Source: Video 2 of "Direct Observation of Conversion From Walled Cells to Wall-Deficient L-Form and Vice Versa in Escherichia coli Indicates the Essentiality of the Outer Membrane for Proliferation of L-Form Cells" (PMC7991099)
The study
The authors trap E. coli in a microfluidic device under a ceiling of stepped height, add or remove cell wall synthesis inhibitors in a high-sucrose, Mg2+-containing medium (NB/MSM), and film how the cells respond. L-form means a bacterial state that proliferates without the cell wall.

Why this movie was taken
To compare three antibiotics and two ceiling heights during treatment and after removal. Wild-type cells (BW25113), anaerobic (air replaced with N2). Antibiotic is present for the first 12 h, then removed for another 12 h; panel labels show + or − drug. Rows: cefsulodin (Cef, top), penicillin G (PenG, middle), fosfomycin (Fos, bottom). Columns: ceiling 0.7 µm (left), 1.1 µm (right). Phase-contrast images without fluorescent markers, every 10 min; clock is hour:min, 00:00 to 24:00. Scale bars 5 µm. Dark square-like structures are braces of the microfluidic plate, not cells.

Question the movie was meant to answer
How do cell shape, growth and division change while each antibiotic is present and after it is removed, and does this differ between antibiotics or ceiling heights?

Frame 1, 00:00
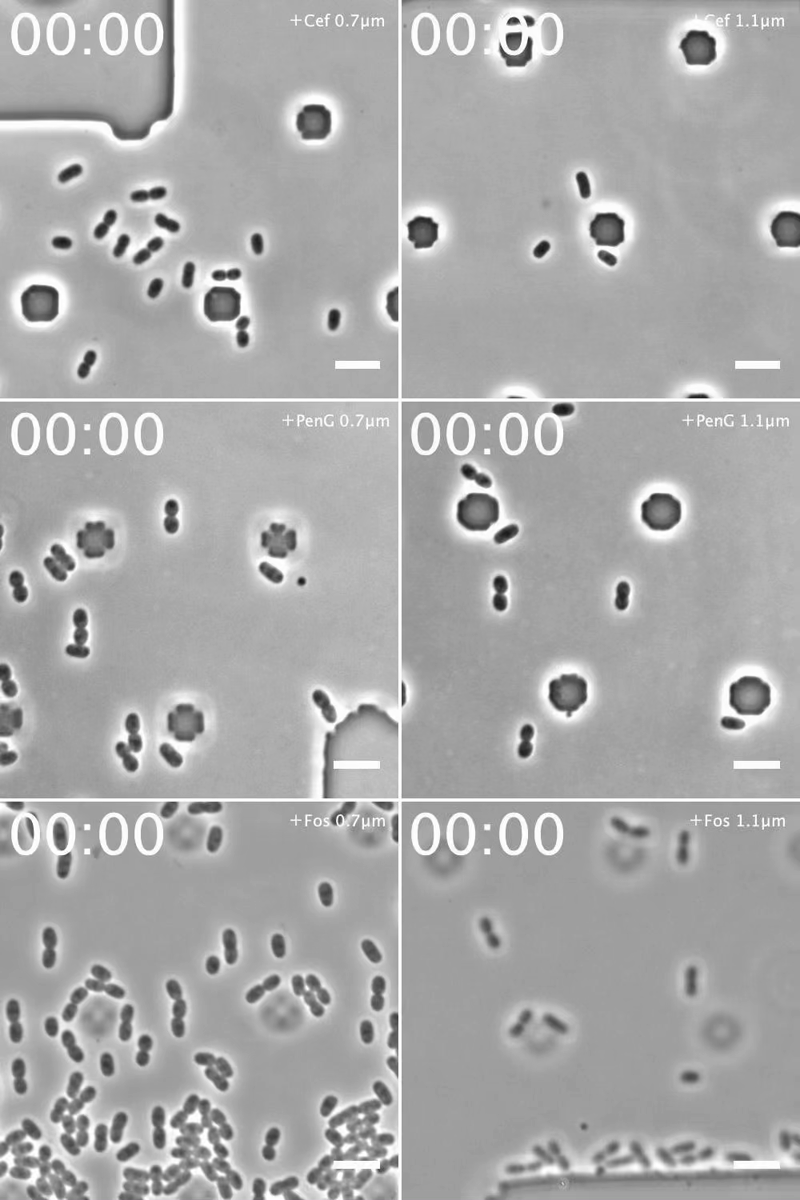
These E. coli still keep their rod shape with a peptidoglycan wall, a crosslinked mesh between the inner and outer membranes that resists turgor. In growing cells, the MreB-guided elongation machinery inserts new wall along the sides, while the FtsZ-organised divisome builds septal wall at midcell, so each rod lengthens and splits in two.

The three drugs attack this supply at different steps. From other work, fosfomycin blocks MurA, the first committed step of precursor synthesis; penicillin G acylates several penicillin-binding proteins, which crosslink the mesh; and cefsulodin mainly hits PBP1A and PBP1B, which both polymerise and crosslink glycan. High sucrose lowers the osmotic difference across the envelope and Mg2+ helps stabilise its membranes, so cells losing their wall may swell rather than burst. Without oxygen, respiratory oxidative damage should also be limited. The low ceilings test whether confinement affects wall-deficient growth and later recovery of the rod.

At time zero no drug effect is visible: in all six chambers the cells are compact, phase-dark short rods, roughly 2–3 µm long, and many are pairs pinched at midcell, so the population was dividing when treatment began. Starting density differs greatly, with fosfomycin at 0.7 µm already crowded, so later cell numbers cannot be compared directly between panels.

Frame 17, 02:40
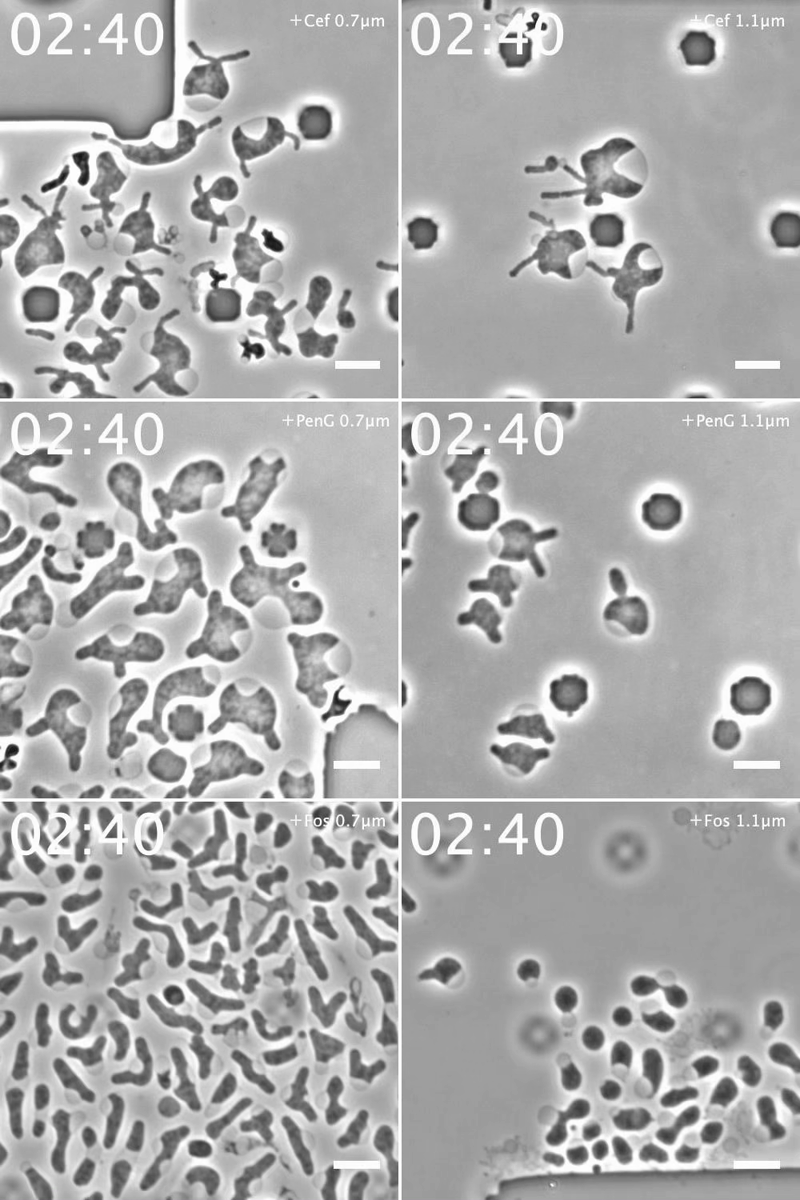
The cells keep making biomass while their wall fails, so growth shifts from a rigid rod to membrane bulging through gaps in the mesh. All three populations first lengthen as rods, then deform in a drug-specific order: penicillin G cells bulge by about 00:50, cefsulodin cells by 01:20 and most fosfomycin cells only by 01:50. Fosfomycin's lag probably reflects existing precursors being used up, whereas β-lactams stop crosslinking directly while autolysins keep cutting.

Cefsulodin cells often open near midcell, probably at division sites, leaving the former rod halves as thin arms on a swollen body; old wall presumably still moulds these arms. Penicillin G cells have stubbier arms, fitting their earlier failure. Fosfomycin cells are mostly round or oval at 1.1 µm but bent and lobed at 0.7 µm, where crowding may contribute.

Pale pockets beside dark cytoplasm are probably expanded periplasm, though internal vacuoles are possible. Shrunken, very dark bodies and pale ghosts suggest some cells died despite osmotic protection.

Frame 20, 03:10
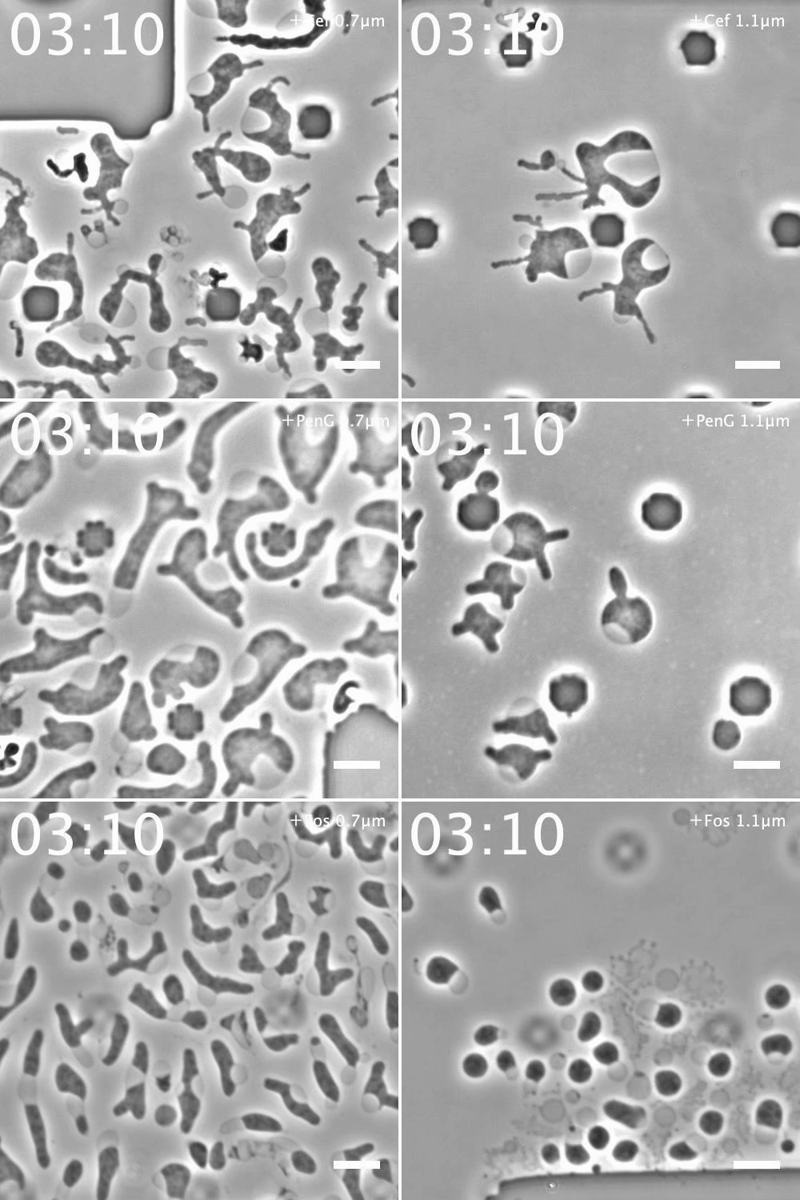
The wall-deficient cells keep growing, but fluid enters the envelope unevenly and membrane failure is now thinning the fosfomycin groups. In the upper cefsulodin cell at 1.1 µm, the pale pocket deepens until cytoplasm flanks it like a horseshoe while a thin outer boundary bridges the gap. That favours expanded periplasm, with the inner membrane pushed back from the outer one, although a nearly encircled pocket in a neighbour could still be a vacuole. The arms barely change, as expected if old wall still holds them.

Penicillin G cells at 0.7 µm become broad and shift past one another, one bending around a brace, as soft bodies would; at 1.1 µm they change less.

Fosfomycin cells at 1.1 µm round up further and spread apart as ghosts and granular debris accumulate, so lysis probably accompanies growth. At 0.7 µm they also thin out, partly by moving away, yet stay elongated or bent; crowding therefore isn't needed to maintain those shapes, and retained wall or confinement may be.

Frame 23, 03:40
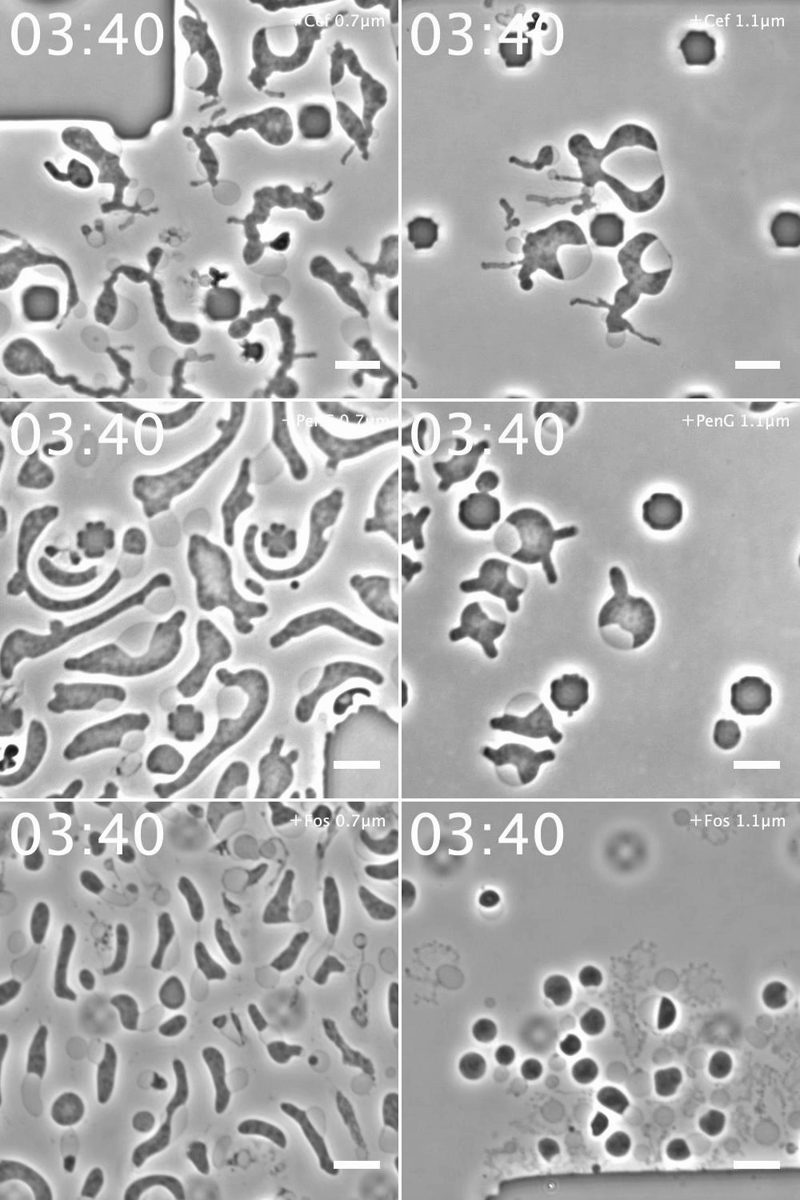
The softened cells are now being drawn out and, in places, probably breaking apart without an orderly septum. Penicillin G cells at 0.7 µm slide past braces and stretch into long, narrow bodies. Beside one brace, a curved cell is replaced between 03:30 and 03:40 by a shorter cell and a small fragment. Shear, curvature or confinement could pinch such soft envelopes without FtsZ, though rapid movement makes identities uncertain. At 1.1 µm their counterparts barely move, and stubby arms persist.

Cefsulodin cells at 0.7 µm lengthen into beaded, irregular chains. At 1.1 µm pale pockets keep widening and the lowest cell narrows into linked lobes; some thin arms now lie apart from the bodies, so these old-wall remnants are not permanently attached.

Fosfomycin cells at 1.1 µm provide direct evidence of lysis: an isolated pocketed cell becomes a pale ghost with granular debris by 03:20. Another round cell's cytoplasm retracts into a half-moon, probably as periplasm expands or its membrane loses osmotic control.

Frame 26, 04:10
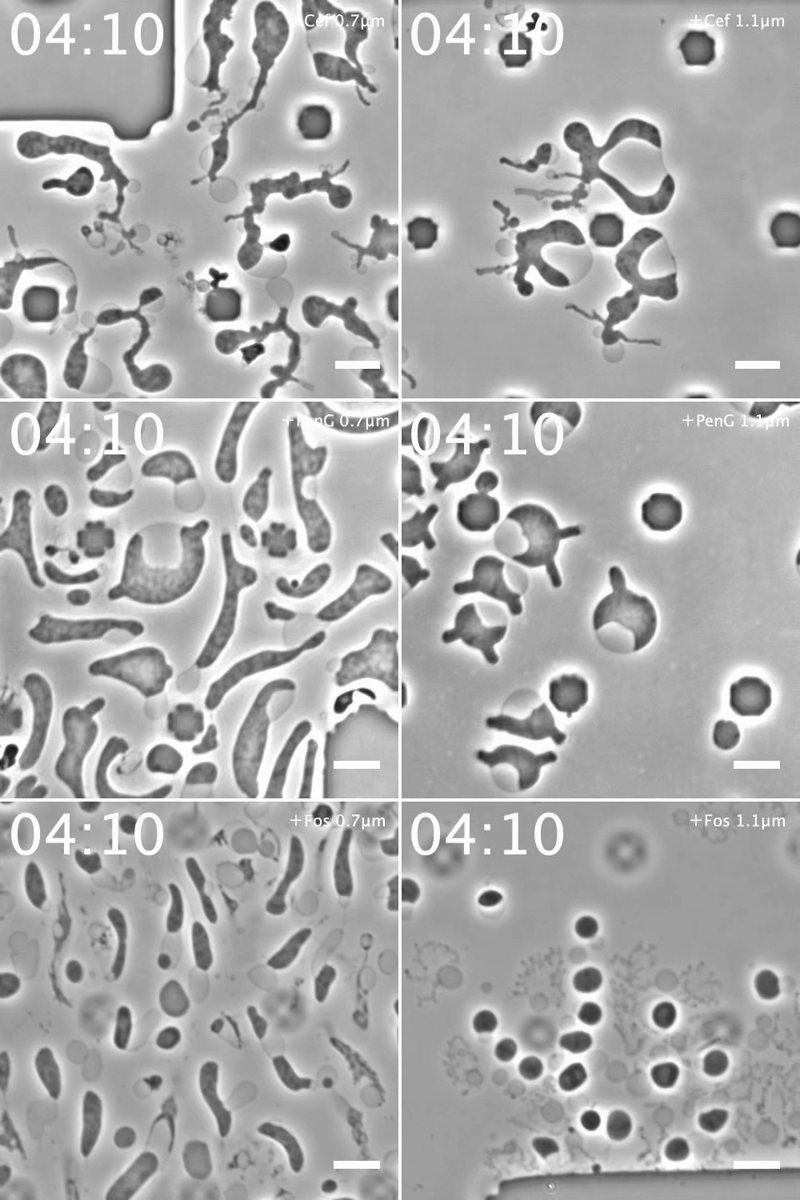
The expanding pale compartment now reshapes the cytoplasm and can apparently divide it inside one shared envelope. In penicillin G at 0.7 µm, one elongated cell rounds up between 03:40 and 04:10 as its pocket deepens into a horseshoe bridged by a thin outer boundary. A hooked neighbour goes further: by 04:00 its cytoplasm has become separate dark bodies around one pale compartment. The inner membrane probably pinched and resealed while the outer membrane stayed joined, without an orderly septum. Both cases strengthen the expanded-periplasm reading over vacuoles.

Both horseshoe-shaped cefsulodin cells at 1.1 µm deepen the same way, whereas their 0.7 µm counterparts keep bulbous ends on thin, beaded necks. Penicillin G cells at 1.1 µm stay in place but keep growing: an isolated cell's cytoplasm gains about a tenth in area in 30 minutes while its pocket widens.

Fosfomycin losses continue: at 1.1 µm, a round cell at the cluster's edge is replaced by granular debris between 03:50 and 04:00, and at 0.7 µm ragged remnants increase. The half-moon cell looks round again, so its earlier shape may have reflected reversible retraction or rotation, not irreversible failure.

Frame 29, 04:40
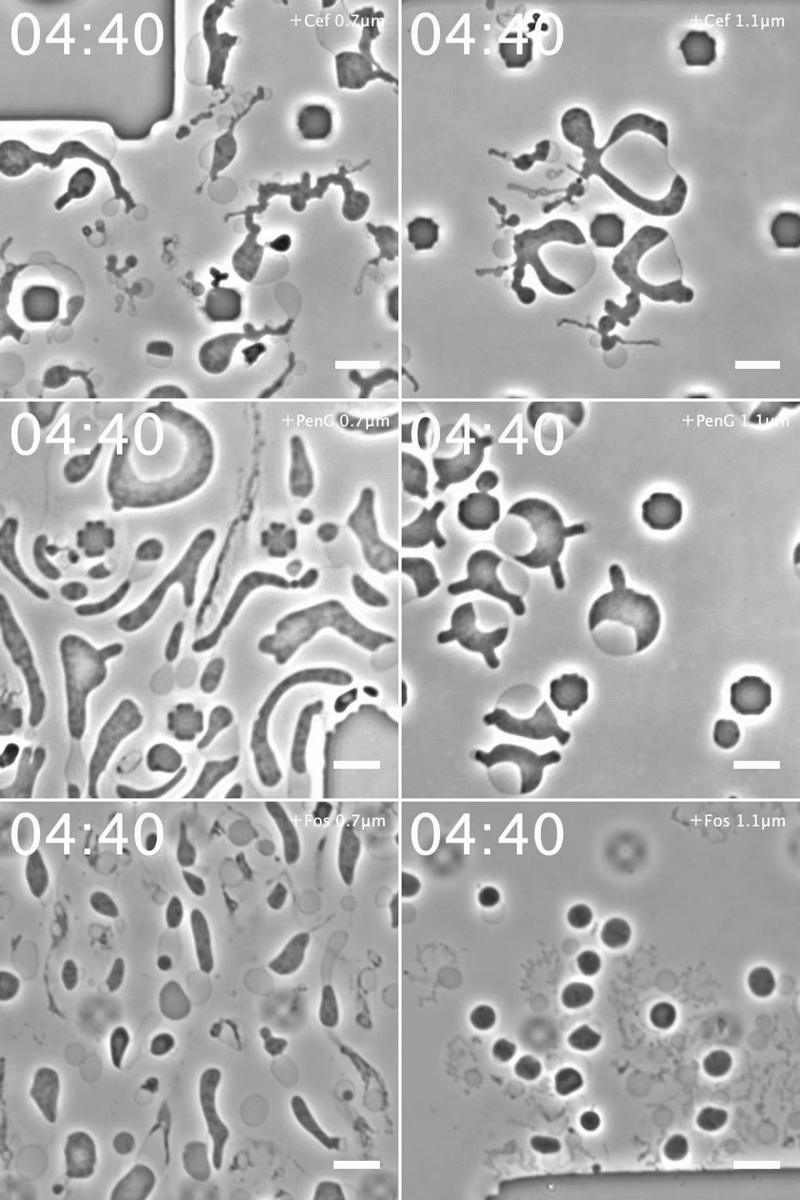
Penicillin G cells at 0.7 µm now show two fates of a softened envelope: proliferation by irregular scission and death by rupture. One angular cell sends out a limb that lengthens through 04:30, and by 04:40 a small spindle lies separate at its tip. A long curved neighbour likewise breaks into several dark pieces. Such uneven fragments suggest membrane pinching under confinement or flow rather than FtsZ-guided midcell division, though unmarked FtsZ cannot be excluded and their viability is unknown.

Beside them, a long cell collapses by 04:20 into a ragged, granular remnant, then draws out into a thread, so osmotic protection is incomplete here too. The horseshoe cell survives; its pocket enlarges until cytoplasm forms a near-ring, probably as periplasm keeps expanding.

At 1.1 µm, penicillin G cells keep their arms and widen their pockets, and cefsulodin cells extend their cytoplasmic rims only slightly. Fosfomycin cells there stay mostly round, but one is lost by 04:20 and a second, streaked at 04:30, is gone by 04:40 while its neighbours stay in place. Lysis is therefore more likely than drift.

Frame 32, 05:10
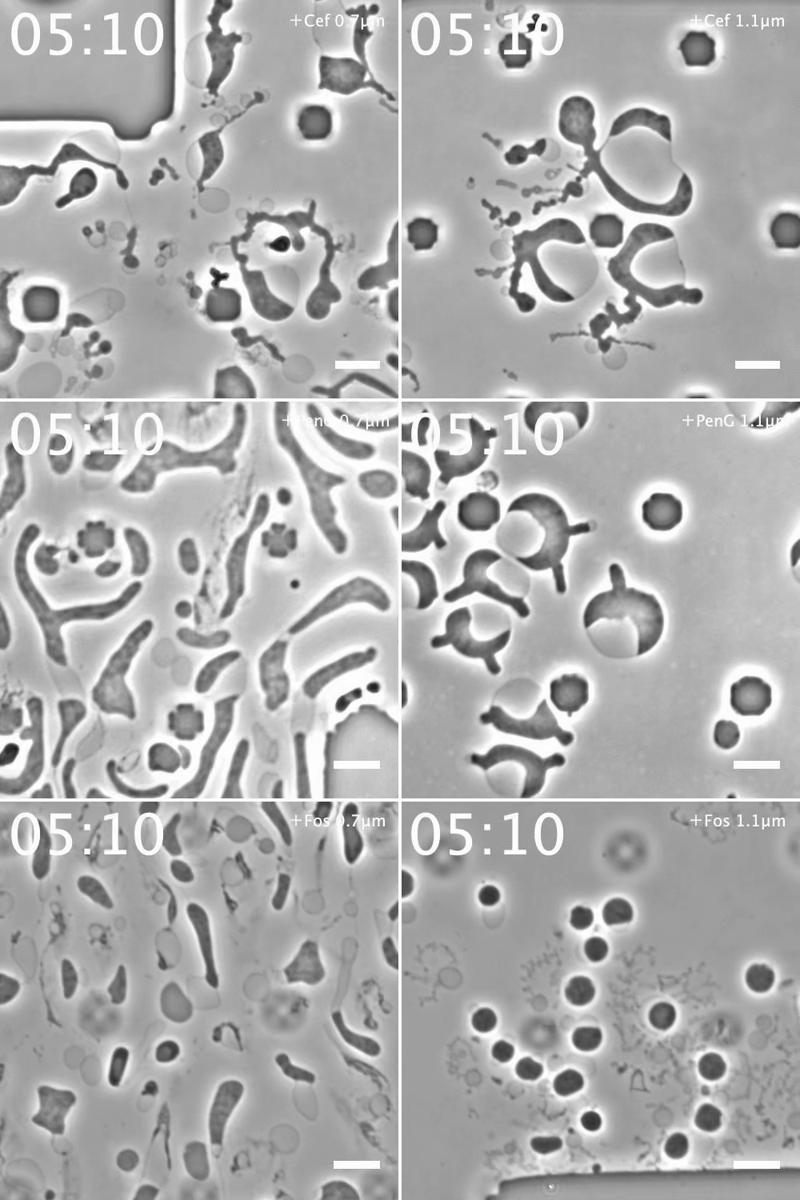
The penicillin G cells at 0.7 µm now show scission of the cytoplasm most clearly. A long curved cell thins at its bend, and by 05:00 two dark bodies face each other across a narrow pale gap. They remain aligned at 05:10, so the inner membrane has probably resealed while outer membrane may still link the halves. A neighbour sheds its beaded tip as small round bodies by 04:50, another unequal split. Meanwhile a triangular cell redistributes its cytoplasm into long limbs within about 20 minutes, which a rigid wall would prevent.

Expanded periplasm may carry a cost: the near-ring cell gives way to granular material at 05:00, probably lysis, although it was already leaving view. At 1.1 µm, a small round penicillin G cell also becomes a pale ghost.

Cefsulodin's beaded chain at 0.7 µm curls into a loop, while its 1.1 µm cells widen slightly. Fosfomycin cells at 0.7 µm turn angular or shorter and thicker; those at 1.1 µm neither divide nor visibly disappear, so loss has paused.

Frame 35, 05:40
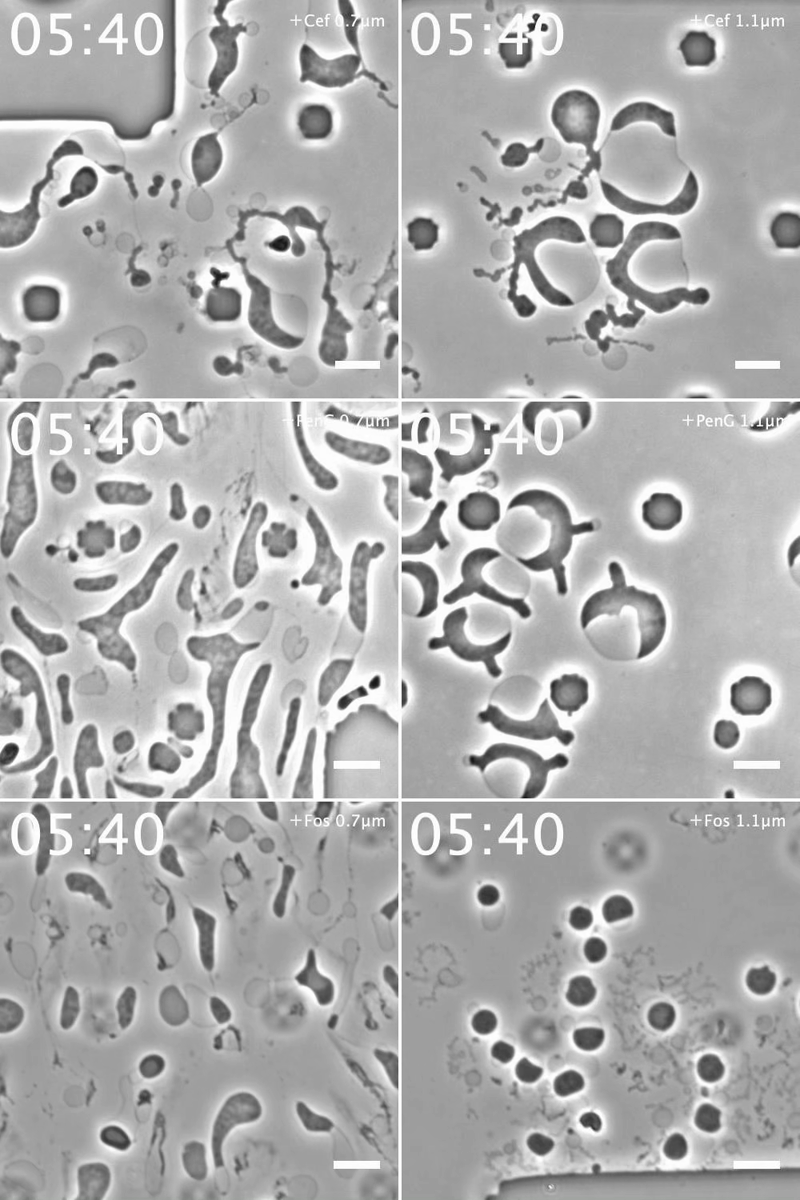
Scission is now working on branches and beads as well as elongated cells. In penicillin G at 0.7 µm, the side arm of a Y-shaped cell thins by 05:20; by 05:30 the parent is a long, unbranched body with a short, sausage-like piece beside it, probably the arm's detached end. Other dark bodies are joined by pale sacs, consistent with cytoplasm splitting before the surrounding outer membrane separates. A beaded cefsulodin chain at 0.7 µm likewise breaks into two bodies by 05:40. Fosfomycin does the same: one cell at 0.7 µm draws out a thin tail at 05:20, and by 05:30 the tail end is a separate small body.

In the upper cefsulodin cell at 1.1 µm, the round lobe swells while the lower crescent loses its dark link to the lobe's neck. Cytoplasm may have drained into the lobe, been cut off from it, or both. A pocketed cell at 0.7 µm instead fills out into a lemon shape, so pocket expansion can be reversible.

Penicillin G cells at 1.1 µm grow slowly without splitting. More fosfomycin cells there become flat-sided or notched, probably as small pockets open, but none clearly lyses.

